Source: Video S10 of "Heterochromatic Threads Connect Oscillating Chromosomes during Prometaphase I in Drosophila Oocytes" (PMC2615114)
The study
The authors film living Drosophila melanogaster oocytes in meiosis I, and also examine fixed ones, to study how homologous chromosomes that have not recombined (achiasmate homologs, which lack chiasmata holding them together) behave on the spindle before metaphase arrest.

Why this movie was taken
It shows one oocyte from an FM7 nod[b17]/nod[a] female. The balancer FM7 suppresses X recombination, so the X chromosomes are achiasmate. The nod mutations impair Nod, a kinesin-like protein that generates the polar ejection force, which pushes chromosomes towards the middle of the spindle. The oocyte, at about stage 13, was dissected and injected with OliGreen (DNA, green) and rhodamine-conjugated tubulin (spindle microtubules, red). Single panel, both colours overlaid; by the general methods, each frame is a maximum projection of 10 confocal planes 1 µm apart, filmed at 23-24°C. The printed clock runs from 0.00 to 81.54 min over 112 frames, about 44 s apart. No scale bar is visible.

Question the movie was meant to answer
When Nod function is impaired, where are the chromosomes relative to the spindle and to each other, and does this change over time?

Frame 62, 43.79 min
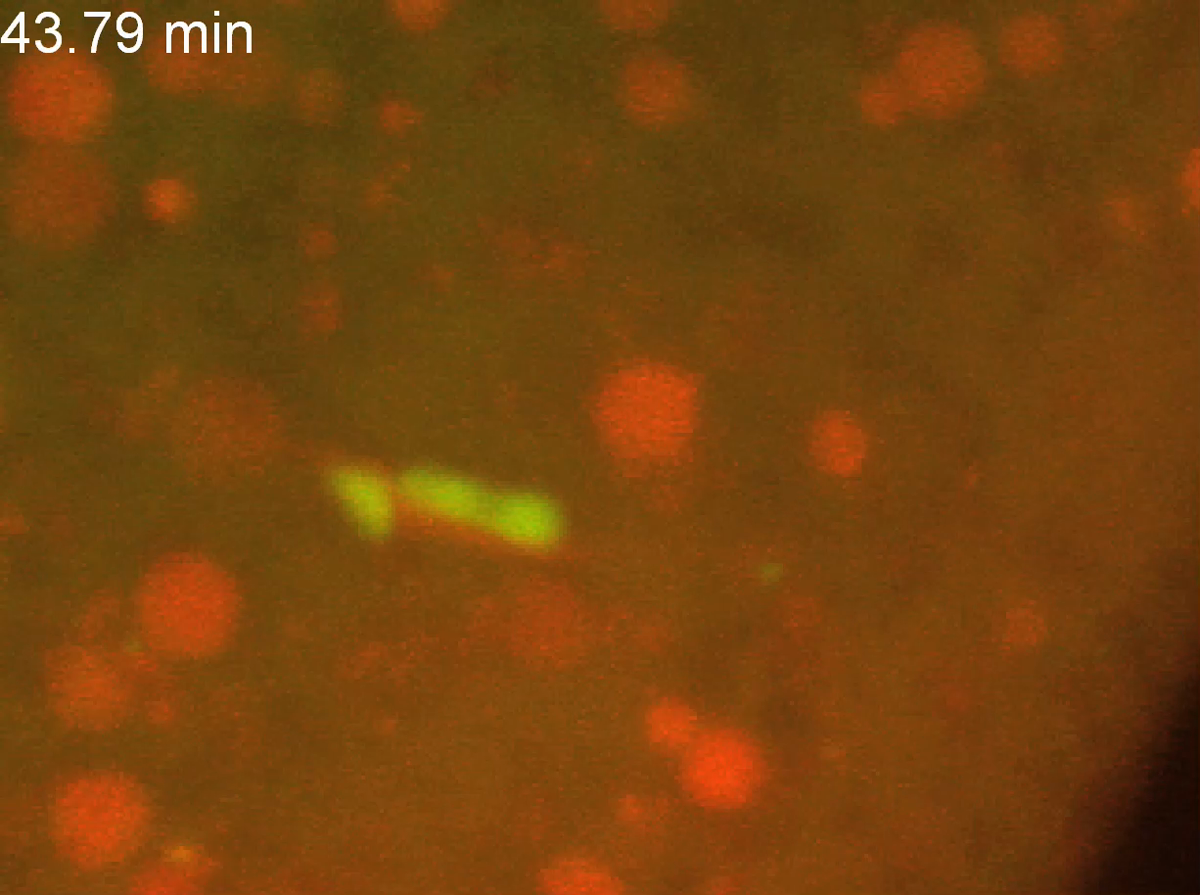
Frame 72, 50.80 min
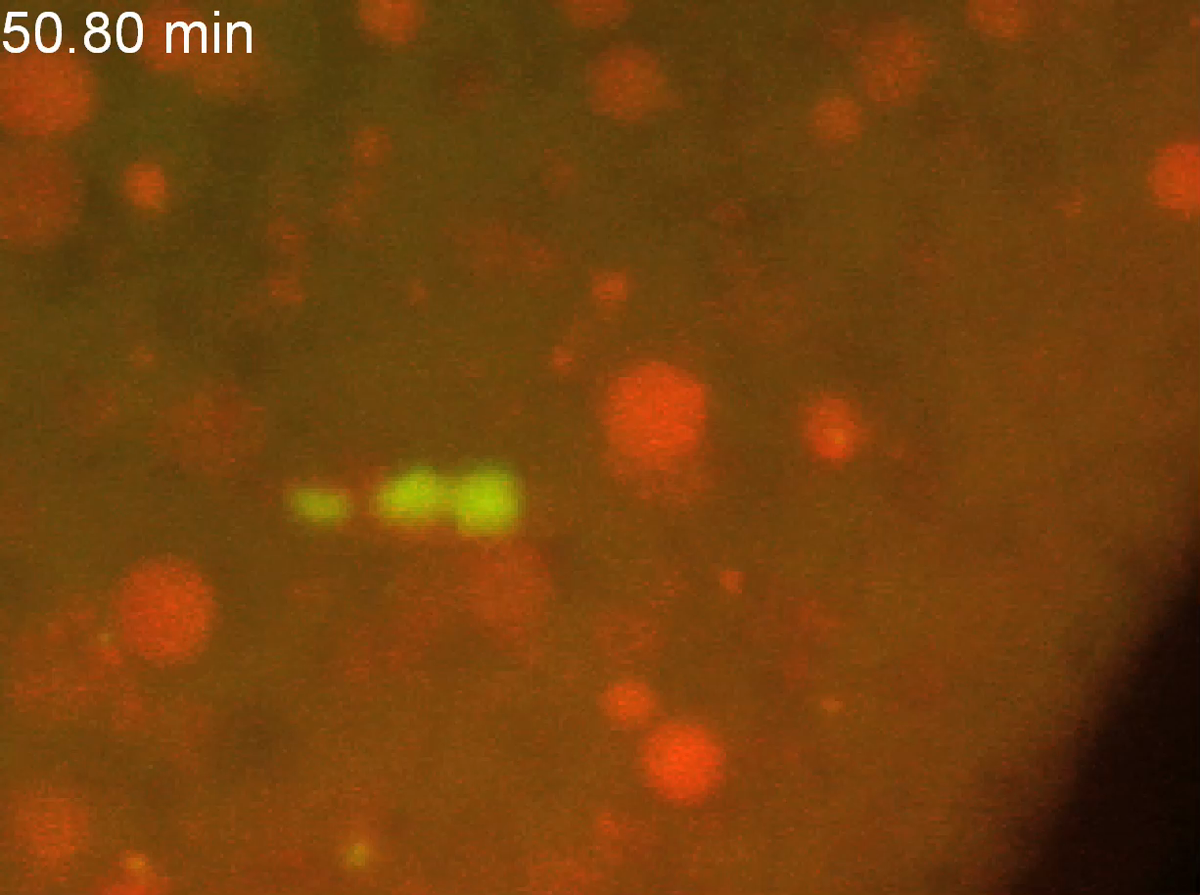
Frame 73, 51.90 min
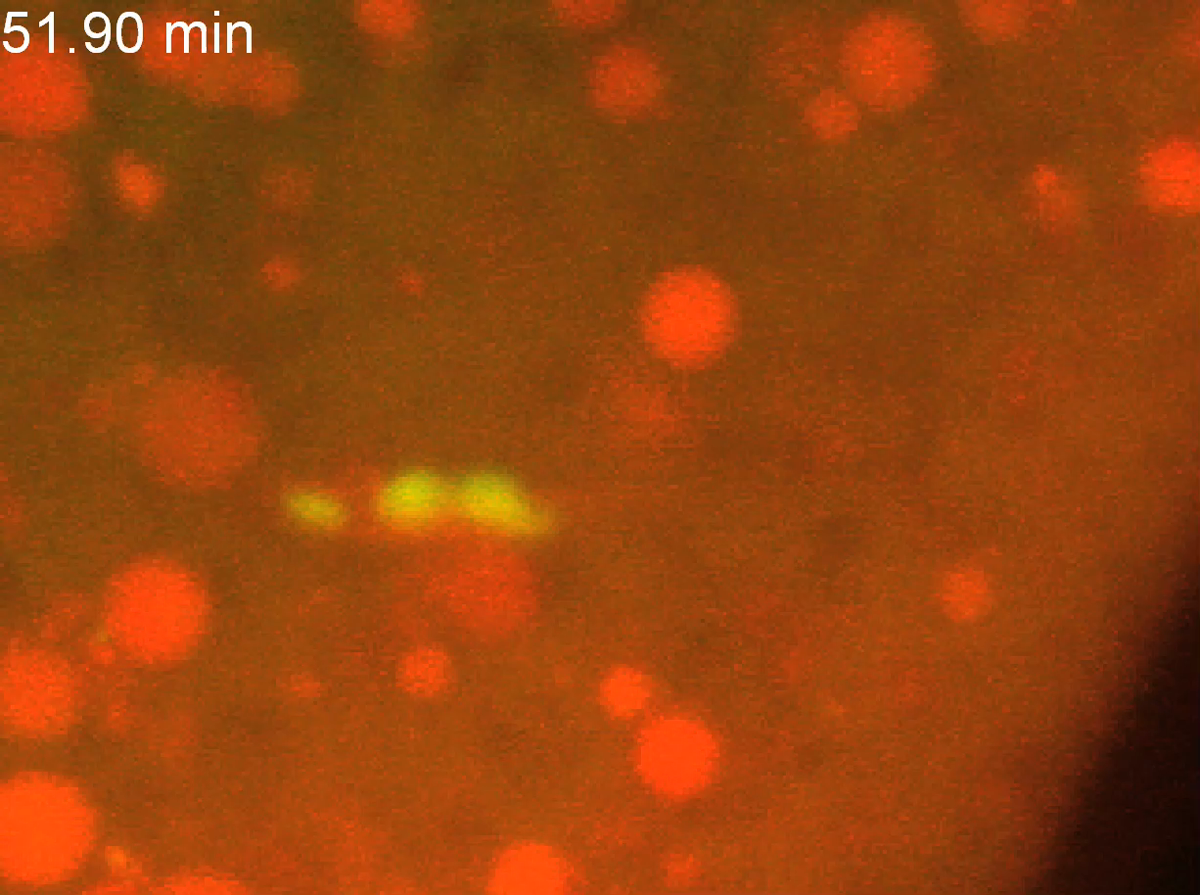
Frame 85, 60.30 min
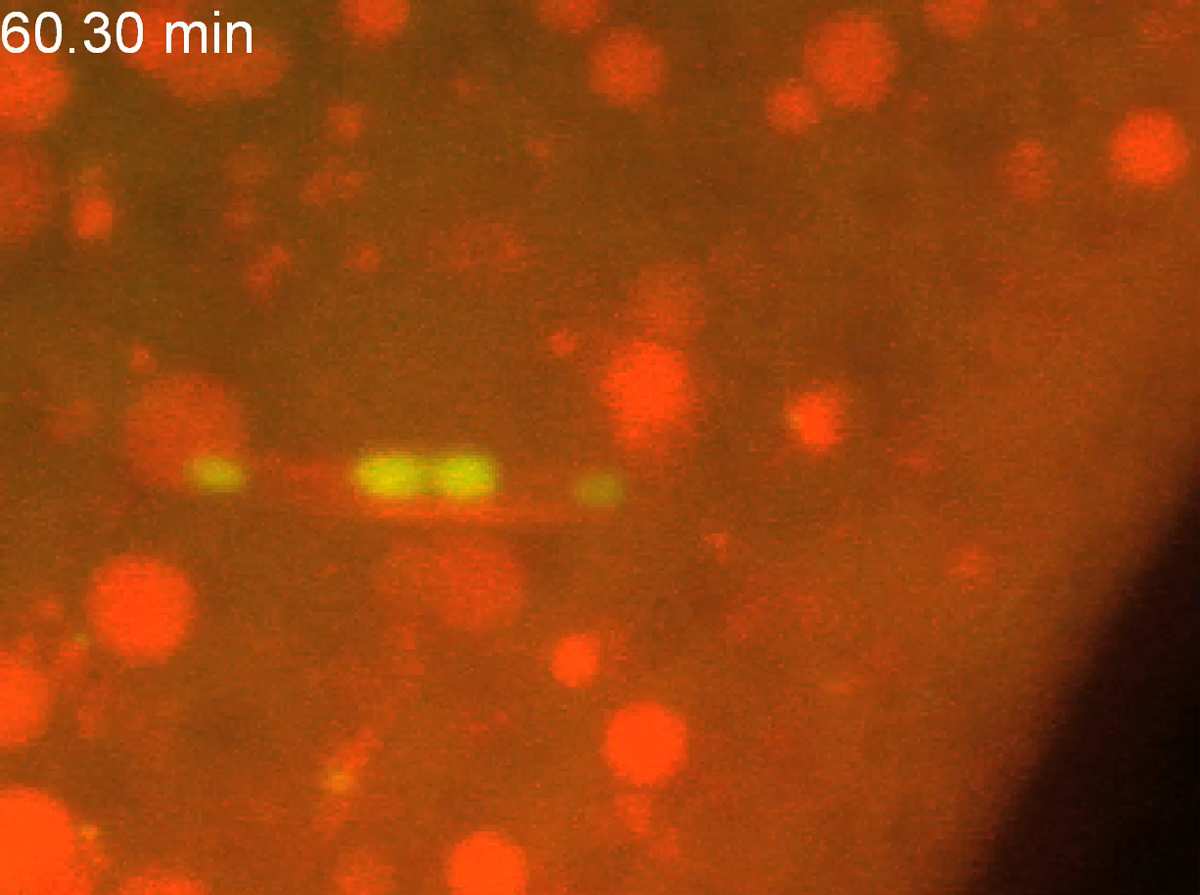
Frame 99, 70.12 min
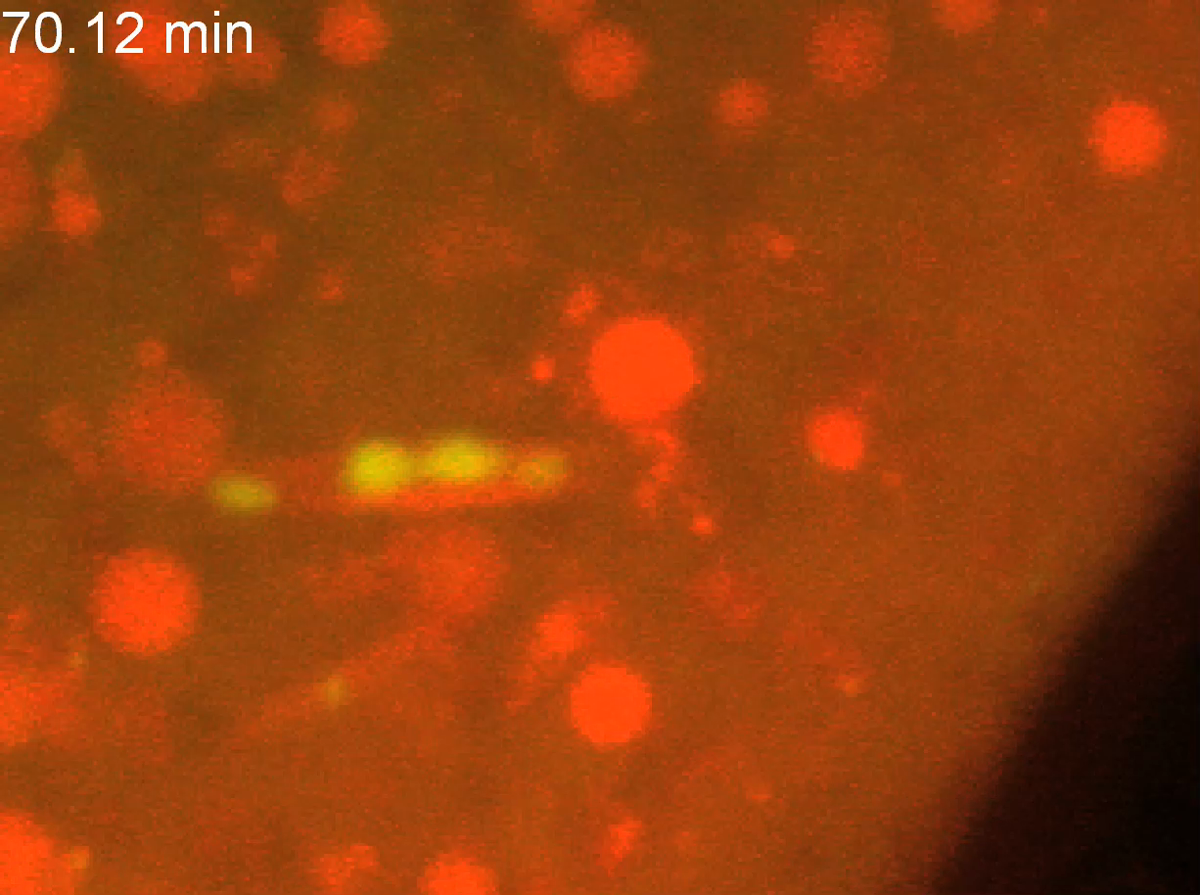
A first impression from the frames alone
A tiny DNA-positive body ends in its own tapering, apparently bipolar tubulin streak whose axis reorients. Frames show a tiny OliGreen body at the spindle tip around frame 58. It leaves the spindle, and by about frames 83-86 it is associated with a rhodamine-tubulin streak. By frame 99 the streak tapers away on both sides of the body, and its orientation differs between frames 86, 99, 102 and 108. Established knowledge: Drosophila oocyte chromatin organizes microtubules without centrosomes, and chromosomes separated from the main spindle have been linked to loss of Nod in fixed material. Inference: a single fourth chromosome, the smallest in the genome, may be enough to build a small bipolar array. The movie would then show the order of events: loss first, visible microtubules minutes later.

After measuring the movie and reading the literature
A lost tiny chromosome sits in a microtubule streak
In one living fruit-fly egg, a tiny body that the authors identify as the smallest chromosome slips off the spindle tip and is later seen within its own small two-ended streak of microtubules, which turns over about 27 minutes.

What cannot be tested comes first. This is one lost body in one oocyte (1 of 1). There are no pole, passenger-complex or histone markers, no FISH and no second nod movie, and red gain changes just before the streak becomes obvious. The finding is therefore about shape and position, not mechanism.

In fly oocytes the spindle has no centrosomes and microtubules form around chromosomes. Nod pushes chromosomes towards the spindle middle. At the start of this nod movie a tiny OliGreen dot lies at each spindle end, as expected for the two 4th chromosomes. The right one sits at the tip through frame 58, then leaves, drifts, and crosses the cytoplasm under the spindle in a burst near 7 µm/min in image coordinates. It touches the lower edge in frames 73-75 and reappears. Figure S2 marks this loss with an arrowhead and names the body an achiasmate 4th, so the escape is already reported.

Figure S2 is DNA-only. In the red channel a streak lies on both sides of the dot from frames 75-76 to the end, tapering over about 3-5 µm in all. The dot is far shorter than the streak, though slightly elongated along it in some late frames. The weaker arm beats the 95th percentile of random cytoplasm in 21 of 37 frames, about two expected; 16 of 37 do not pass alone, and only 1 of 6 does in frames 90-95. The axis lies at 100-110° in frames 84-89, 140-165° in frames 96-99, is scattered in 100-105 and is 115-130° at the end. The streak follows the moving dot, which argues against a fixed cytoplasmic bundle.

The claimed order is weak. Red gain and focus change between frames 72 and 73. Diffuse red signal already surrounds the dot at frames 69-72, and 2 of 8 frames in 59-66 pass the arm test while 0 of 6 do in 67-72. Build-up after loss and carry-over of spindle-tip microtubules both remain open.

Four other movies, all Nod-positive and sampled by eye, show no body off the spindle, so repetition is untestable.

The passages read in the source do not mention these microtubules. Chromosome-confined nucleation is established (PMC6168254), so this is an expected kind of event. The 1992 nod study could not be opened and may describe it in fixed oocytes. What seems left as new is a live tubulin view of one lost 4th chromosome.

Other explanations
1. Microtubules carried away from the spindle tip. For: the dot is at the end of a red fibre at frame 58; 2 of 8 frames in 59-66 pass the arm test. Against: 0 of 6 pass in frames 67-72 and no clear streak is seen in the crops, although at lower red gain. About 25%; not excluded.

2. The body rides a pre-existing cytoplasmic bundle. For: fast run at frames 67-68; an arm reaches towards the droplet under the main spindle in frames 85-90 and 97-99. Against: arms on both sides follow the body as it moves and the axis turns; random sites rarely show this. About 10-15%.

3. Bleed-through or display artefact. For: the green dot itself is slightly elongated along the streak in some late frames. Against: the red streak is far longer than the dot and persists while the mean red level is stable (frames 73, 86, 99: 149.5, 149.4, 150.1). Under 5%.

4. The body is not a chromosome. For: other tiny green specks lie in the ooplasm. Against: it begins as one of a pair at the spindle ends and the authors identify it as a 4th. About 5%.

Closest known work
Nearest paper opened: PMC2615114 (the source, by passages and Figure S2). Same oocyte and same loss of a 4th; what is left as new is only the tubulin streak around it.

PMC6168254 (Romé & Ohkura 2018, opened by passages): nucleation is restricted to chromosome vicinity, and truncated Subito makes chromosome-free ectopic spindles. Same principle; different cause and no lost chromosome.

PMC3154956 (opened by passages): live imaging by the same method; spindles dissolve and chromosomes disperse; no single-4th array in the passages returned.

PMC7202005, PMC3022845 and PMC13174702: keyword-searched; nothing found on a lone 4th with its own microtubules.

PMC2289365 (Theurkauf & Hawley 1992, nod and nonexchange chromosomes): NOT opened, not in the open collection. It may describe this in fixed oocytes, so priority is unresolved. From memory only, unverified: ncd mutants form small separate spindles around individual chromosomes.

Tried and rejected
Timing tubulin onset: rejected because of the red gain and focus step at frames 72-73. The first ray statistic averaged both arms; it was replaced by the weaker-arm test with a random-site null, which is stricter and leaves 16 of 37 frames below threshold. Whole-image registration gave near-zero drift for most pairs and was not used, so speeds are image-frame speeds. The other-speck control is weak (edge-cut arms). Reading the 1992 nod paper failed. Other movies were sampled by eye only.

